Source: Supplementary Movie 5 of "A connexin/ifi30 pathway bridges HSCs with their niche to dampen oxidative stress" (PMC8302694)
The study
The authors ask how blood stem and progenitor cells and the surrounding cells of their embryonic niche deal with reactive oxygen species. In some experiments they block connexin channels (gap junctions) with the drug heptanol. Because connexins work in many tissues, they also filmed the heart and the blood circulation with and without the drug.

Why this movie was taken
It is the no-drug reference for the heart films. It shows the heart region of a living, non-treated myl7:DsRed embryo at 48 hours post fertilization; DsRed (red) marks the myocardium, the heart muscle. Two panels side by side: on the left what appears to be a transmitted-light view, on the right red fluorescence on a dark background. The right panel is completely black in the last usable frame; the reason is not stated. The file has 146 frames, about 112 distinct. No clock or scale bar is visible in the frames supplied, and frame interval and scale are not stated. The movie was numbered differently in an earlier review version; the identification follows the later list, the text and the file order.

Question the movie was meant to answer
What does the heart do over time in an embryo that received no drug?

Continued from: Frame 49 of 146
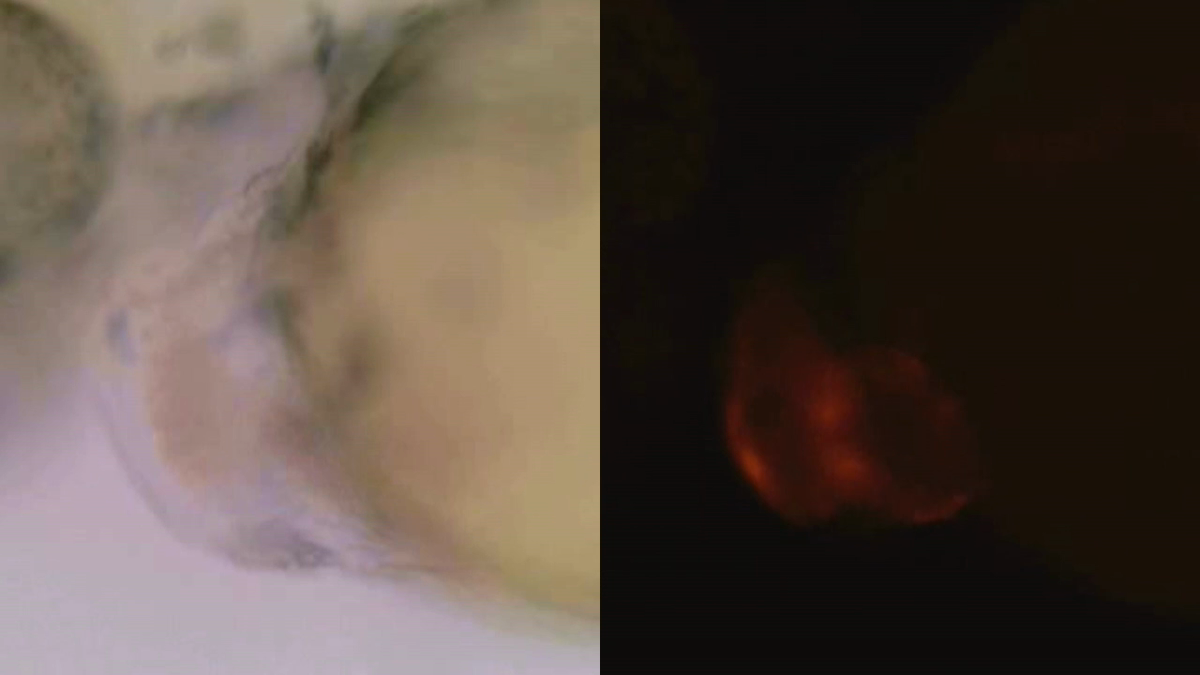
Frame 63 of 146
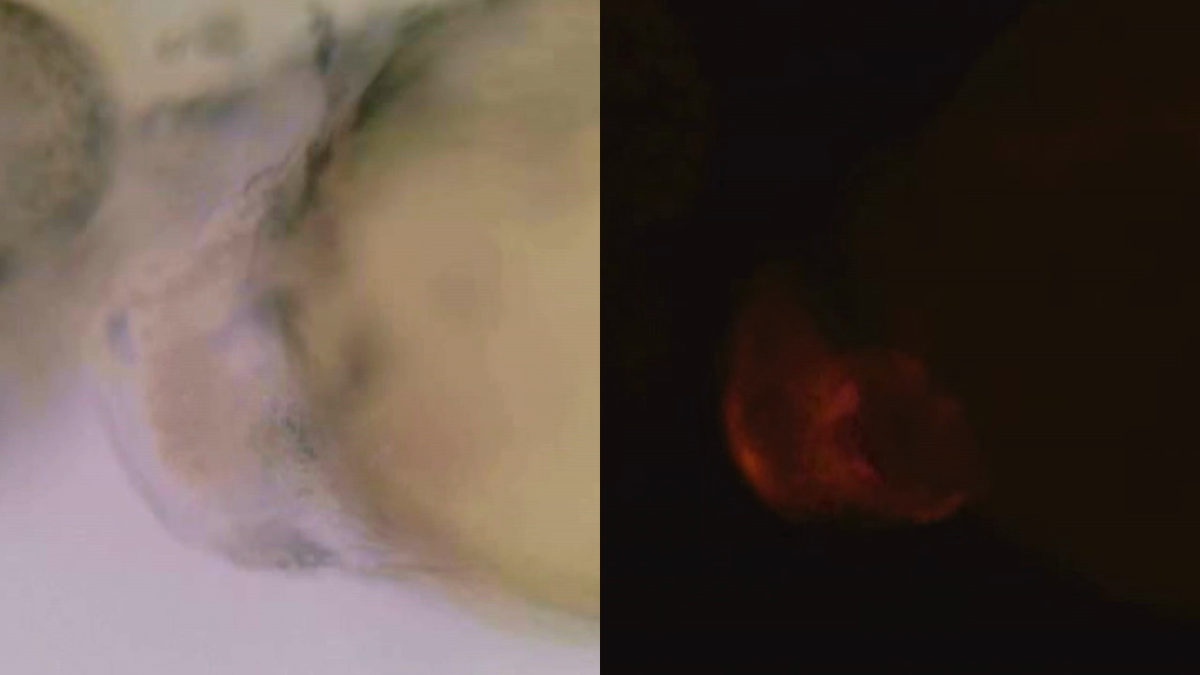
The ventricle seems to narrow only partly, then relaxes and starts to refill. The DsRed-marked junction first blurs and dims, then its lower part swings yolkward and two angled patches reappear, resembling the canal at frame 48, though compression leaves dark and bright traces along it and probably exaggerates both the narrowing and the sharp edges. The atrium stays wide, its outer wall nearly still, so both chambers are open again. Venous blood is probably held in the slack atrium until its next contraction.

The red cells stay as a compact block in the ventricle. Beside the atrium the red tint keeps fading and gives way to grey, blocky texture, so no returning blood is visible there; the blood view gives no support to the filling that the open atrium implies, and panel timing remains uncertain.

No deep ventricular narrowing appears, so the contraction suspected at frame 49 was either slight or missed by sampling.

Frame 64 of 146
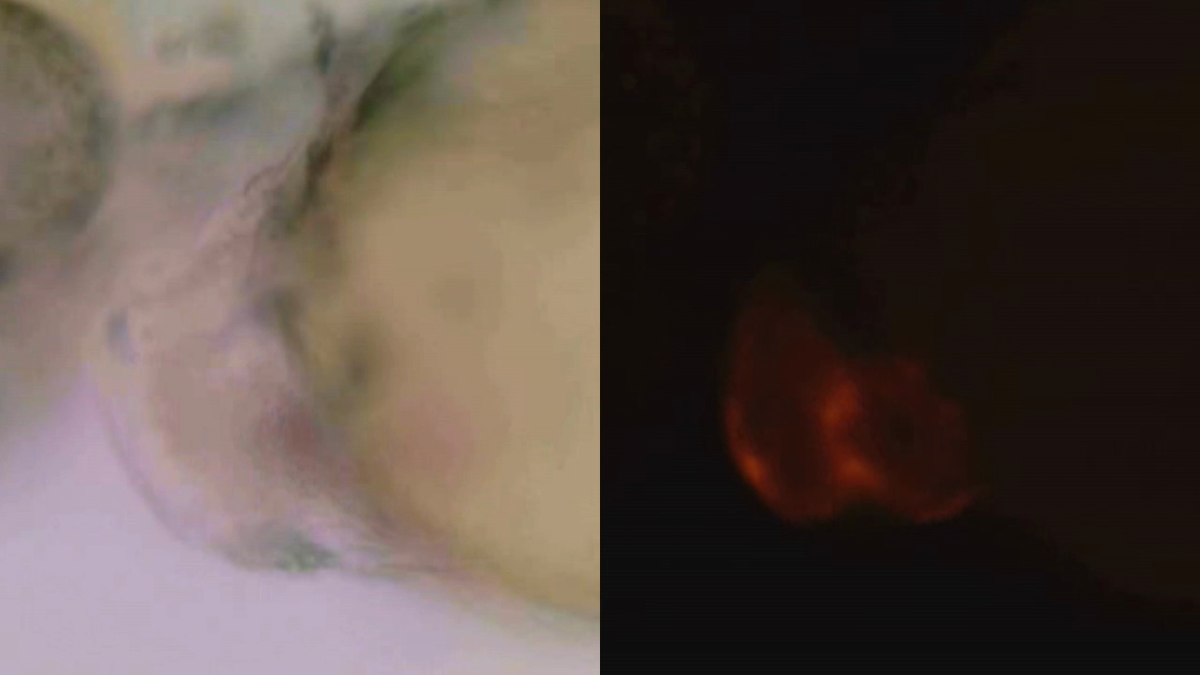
The atrium has contracted and the ventricle looks full, so the emptying that seemed due while both chambers stood open has now happened. The atrium's DsRed-marked wall thickens inward around a smaller dim lumen, while the ventricle is long and smoothly rounded. The junction brightens into two distinct patches with a notch in the heart's lower outline, probably canal muscle gathering as atrial stretch is released and the chambers become more sharply divided.

The red cells show the opposite phase: the ventricular block pales, and a deeper patch appears near the junction with faint tint along the yolk, as expected when the ventricle has ejected and the atrium is filling. This further mismatch favours unsynchronised panels, though each alone supports filling and emptying.

The abrupt changes at frames 34, 49 and 64 coincide with full refreshes of the compressed picture, which recur every fifteen frames. The shapes at these refreshes can be trusted more than the gradual motion and blurred junction described between them, including the partial narrowing before frame 63.

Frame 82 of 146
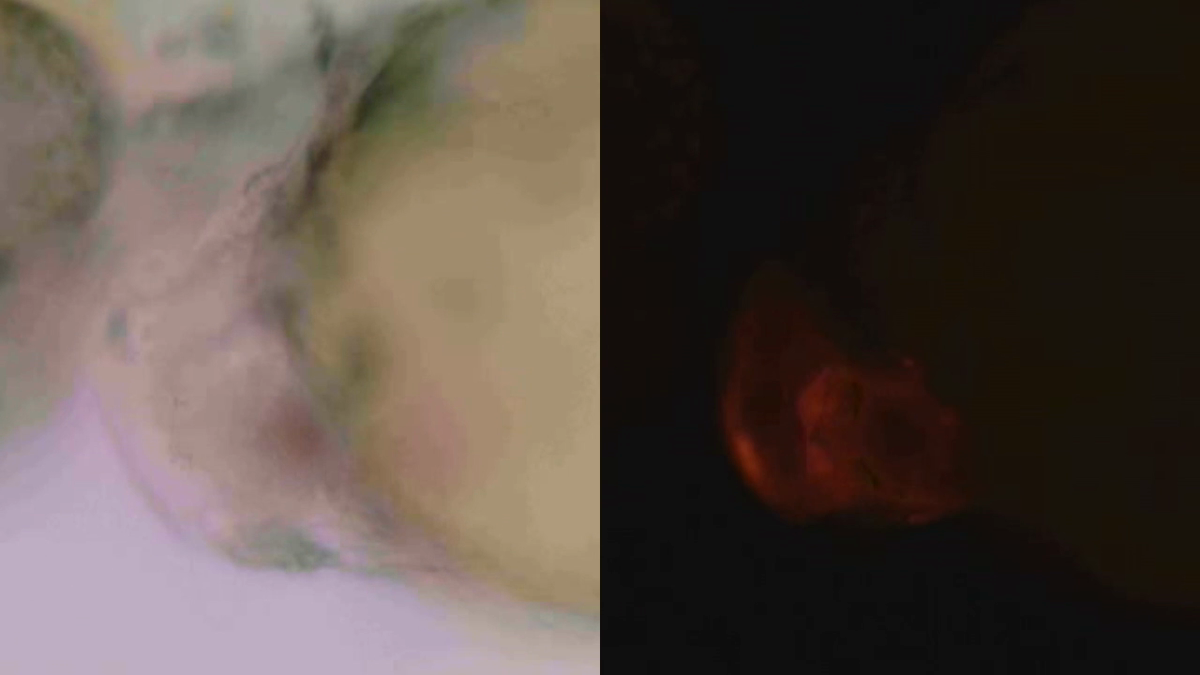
The ventricle contracts twice, with a full refilling and an atrial contraction between. The DsRed-marked junction first swings headward and the bright spot on the ventricle's outer wall rises. It then returns yolkward through a diffuse band until the ventricle has regained almost all its width. At that point the atrium's upper wall has dropped, so atrial muscle is probably pushing blood forward. In the next new picture the junction swings headward again, narrowing the ventricle, and the atrial wall begins to lift. Atrial contraction followed by ventricular contraction is the order expected from conduction through the canal. Compression leaves dark traces where the junction had been, so the first contraction and the gradual return are less certain in extent and timing than the filled state.

The red cells do not follow this back-and-forth. The ventricle stays pale while the patch beside the atrium gradually becomes compact and deeper, fitting venous filling. This steadier course again favours poor synchrony between the panels.

A dim area returns inside the refilled ventricle where it lay at frame 49, which supports reading it as lumen.

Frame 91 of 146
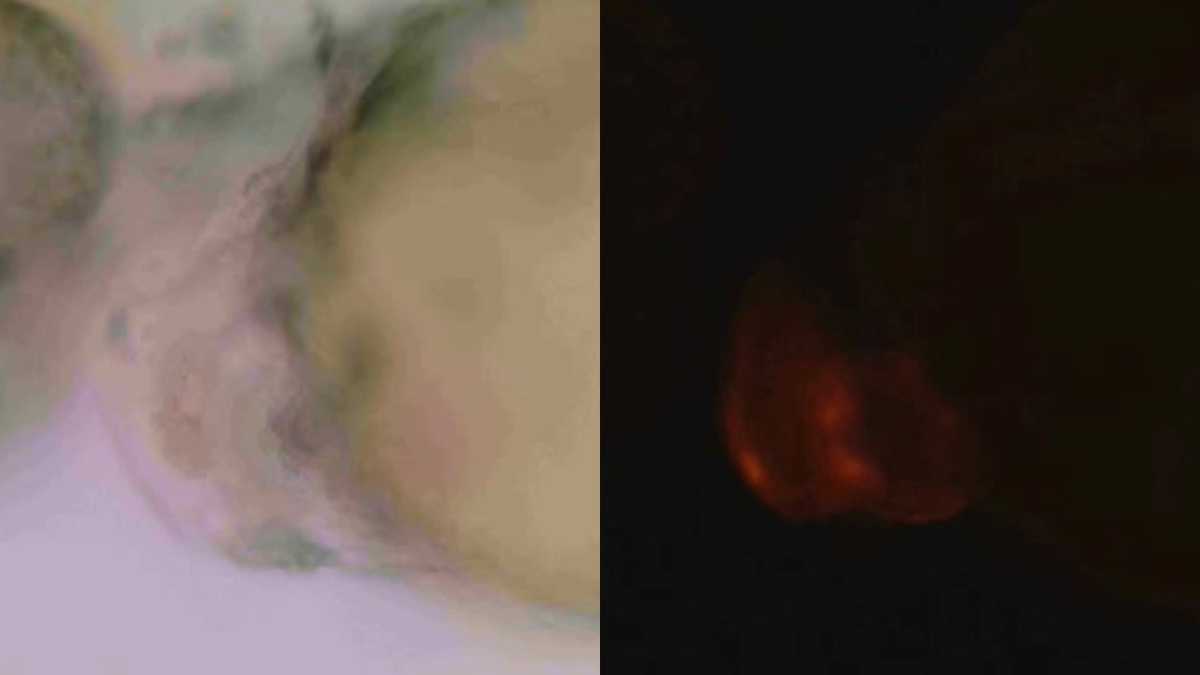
The ventricle comes out of contraction and starts refilling. While it is held contracted, the DsRed-marked junction stays headward and the atrial lumen becomes clearer and wider, as expected when slack atrial muscle is stretched by venous return. Only at the end does the junction move back yolkward, widening the ventricle and taking space from the atrium on that side. The atrium's outer wall stays rounded, so atrial contraction, if begun, is still slight. Early refilling is probably passive, as relaxing ventricular muscle lets the canal spring back.

The junction again forms two compact patches, now without the dark traces, which supports canal muscle on either side of the passage as a real feature of the relaxed heart.

Red cells pale beside the atrium and collect as a rounded patch in the ventricle, consistent with forward transfer. This patch appears while the DsRed-marked ventricle is still narrow, so the final agreement does not establish synchrony between the panels.

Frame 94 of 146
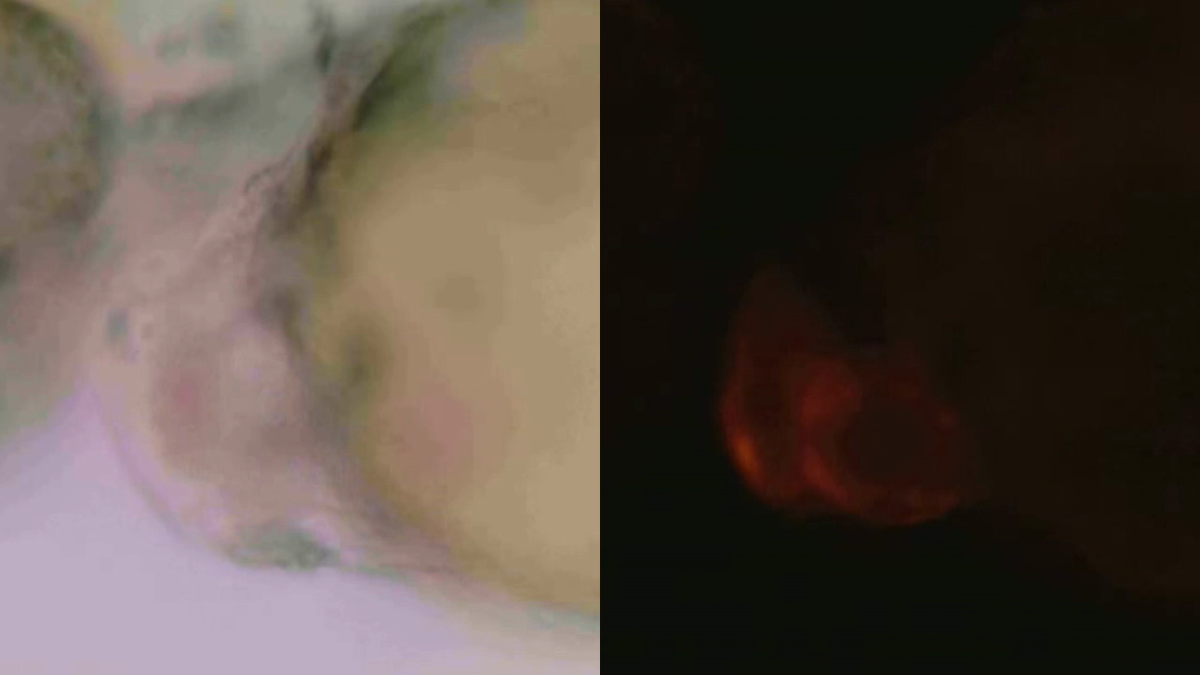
The ventricle has contracted while the atrium has filled, repeating the exchange seen at frame 10. The heart first holds its earlier shape, then the DsRed-marked junction shifts headward in one step, narrowing the ventricular lumen and leaving a rounder, wider atrial one. The bright spot low on the ventricle's outer wall also rises slightly, so the muscle probably shortens lengthwise as it draws the canal toward itself. The two junction patches dim and join into a curved band around the atrium, as expected if its relaxed wall is stretched by venous return.

No separate atrial emptying comes before this. It was probably missed, or the smaller atrium at frame 91 was already largely emptied, so my reading there of purely passive early refilling was too firm.

The red cells still tint the ventricle, more pinkly, while the darker patch beside the atrium fades. That fits a ventricle just filled, not one emptying, again favouring unsynchronised panels.

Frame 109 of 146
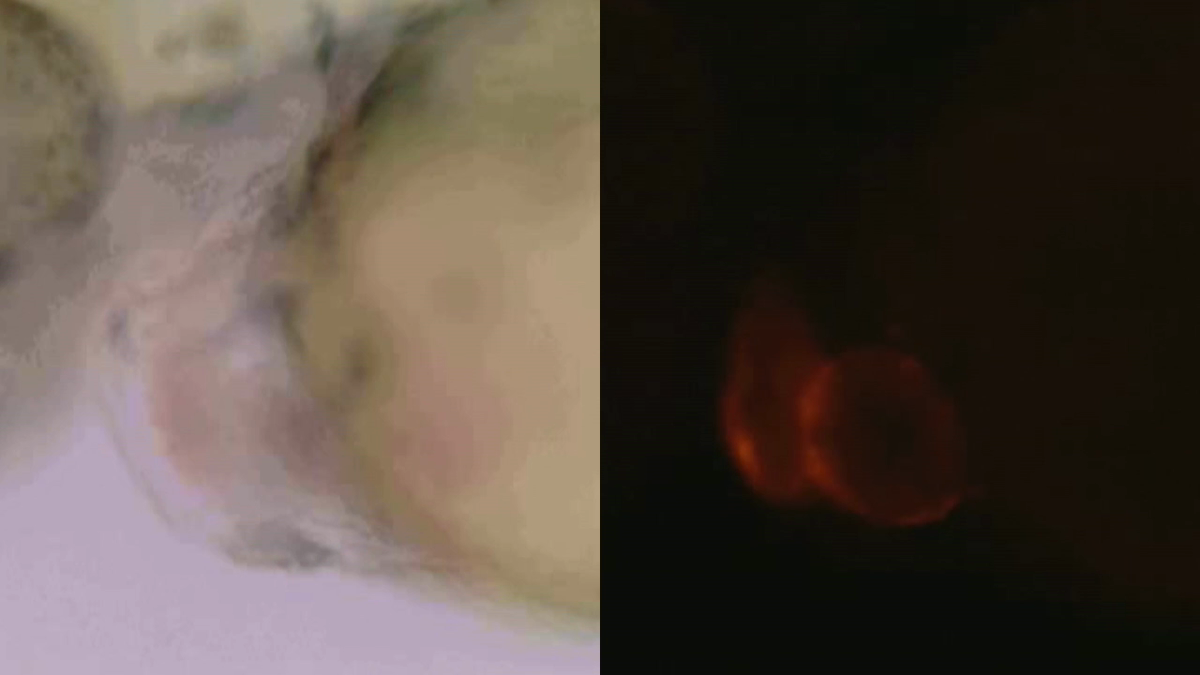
The heart goes through one exchange in order: the ventricle refills while the atrium gets smaller, then the ventricle contracts and the atrium fills. The DsRed-marked junction first moves yolkward, slowly and then further, broadening the ventricle and narrowing the atrial lumen, as expected if atrial muscle is pushing blood forward. It then swings headward, the ventricle narrows and its lower end rises, and the atrium rounds into a thin-walled ring that bulges toward the ventricle. Shortening ventricular muscle is probably pulling the canal headward, while venous return stretches the slack atrium. This supplies the emptying step not seen before frame 94 and supports coordinated chambers without drug, though not a rate.

The two junction patches now stay bright, joined in one band, in a contracted heart, so I was wrong to tie them to relaxation and their dimming to stretch.

Red cells pale in the ventricle while DsRed shows it filling, and tint it again during contraction, another mismatch between panels.

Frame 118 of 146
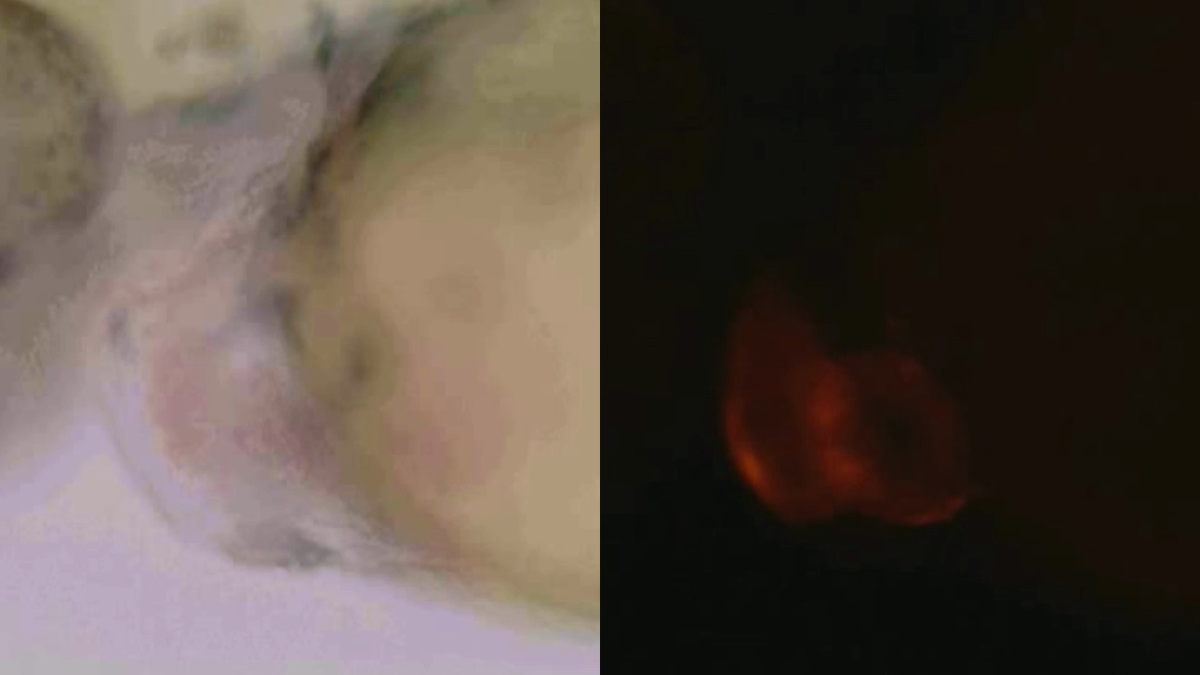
The ventricle relaxes and refills after its contraction, while the atrium still looks well filled. The heart first holds its contracted shape; the upper part of the DsRed-marked junction then softens and spreads toward the atrium, and finally the whole junction moves yolkward. The ventricle broadens and its lower end drops, with the bright spot on its outer wall sliding down, so the muscle is probably lengthening again. The atrium gives up space only on the junction side and its outer wall hardly moves. That fits elastic recoil of the canal and early filling, although the start of atrial contraction cannot be excluded. The junction separates into two broad patches as the ventricle relaxes.

Red cells remain in the ventricle, while the patch beside the atrium turns pinker and reaches across the paler gap. This is compatible with blood passing forward, but given the earlier mismatches between panels it is weak support.

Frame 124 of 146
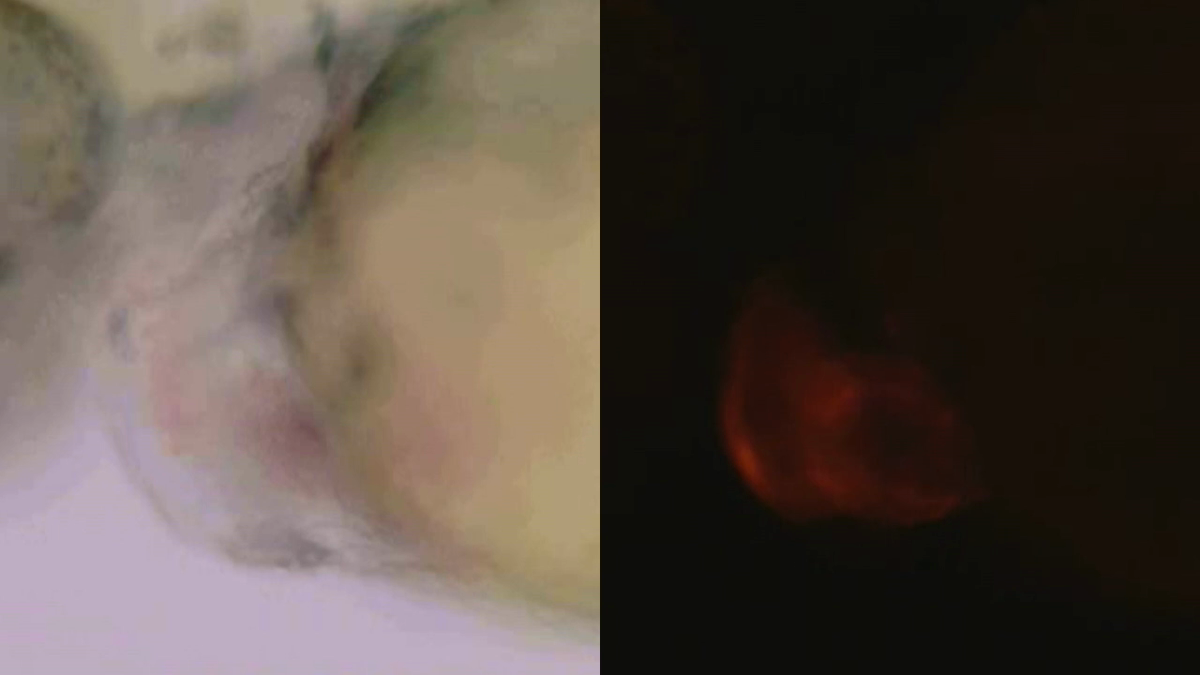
The atrium contracts at the end of this interval, while the ventricle stays partly filled. The heart nearly keeps its refilled shape, with the DsRed-marked junction easing only slightly headward, then changes in the last step: the atrium's upper wall drops clearly and its dim lumen flattens, as at frames 22 and 34. The ventricle keeps its width, so it is not visibly contracting. The junction broadens and dims without swinging headward, probably because canal muscle tilts, or moves while the picture is taken, as the atrial wall draws in. Atrial muscle is probably pushing blood toward the ventricle.

The red cells show a different phase. Their tint thins in the ventricle and gathers into a compact, darker patch beside the atrium, as expected after ventricular ejection while a slack atrium fills. A contracting atrium should be losing blood, so this is another mismatch between the panels and does not show the direction of flow.

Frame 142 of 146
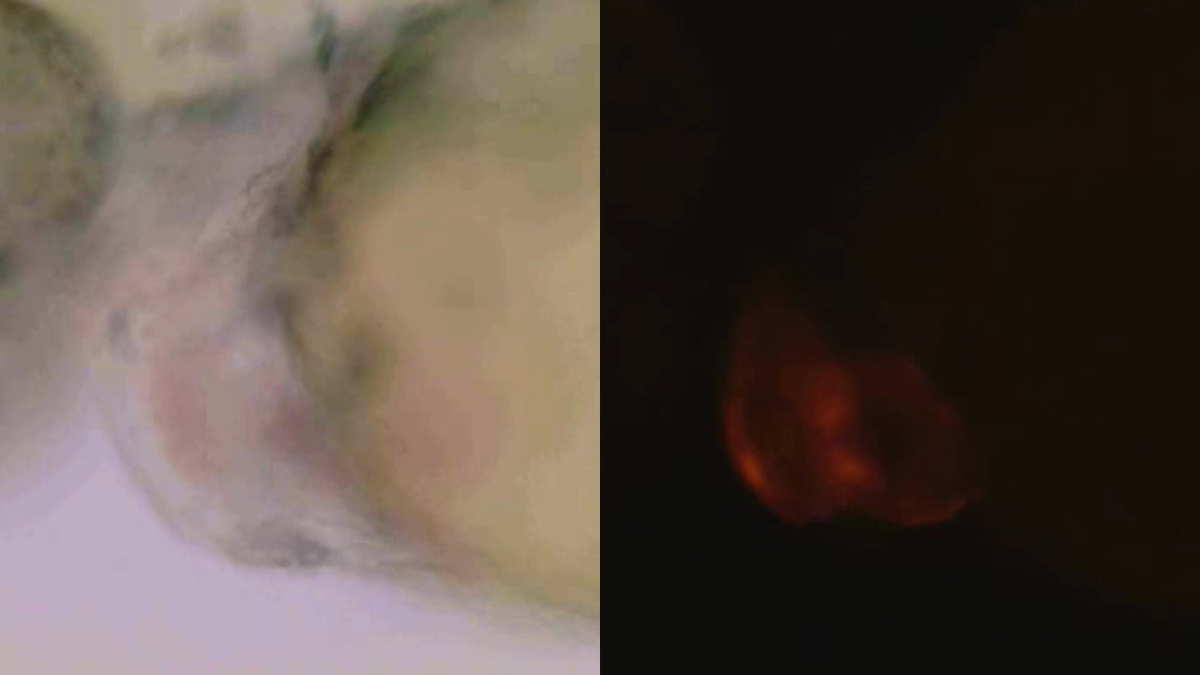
The ventricle contracts, refills, contracts again and starts to refill, with the atrium changing the opposite way each time. The DsRed-marked junction first moves headward gradually, narrowing the ventricle while its lower end rises and the atrium rounds up. Coming straight after the atrial contraction at frame 124, this is again the order expected from atrium-to-ventricle conduction. The junction then returns yolkward, the ventricle lengthens and the atrial ring gets smaller, probably as atrial muscle pushes blood forward. A second, quicker headward swing and return follow. By the end the junction is split into two bright patches and the atrium is still open, so the last refilling may be mostly recoil of relaxing ventricular muscle.

Red cells shift only once: the patch beside the atrium pales and the ventricle gains a compact tint, which fits forward transfer. That tint appears while DsRed shows the ventricle contracted, again favouring unsynchronised panels. The repeated alternation supports coordinated beating without drug, but gives no rate.

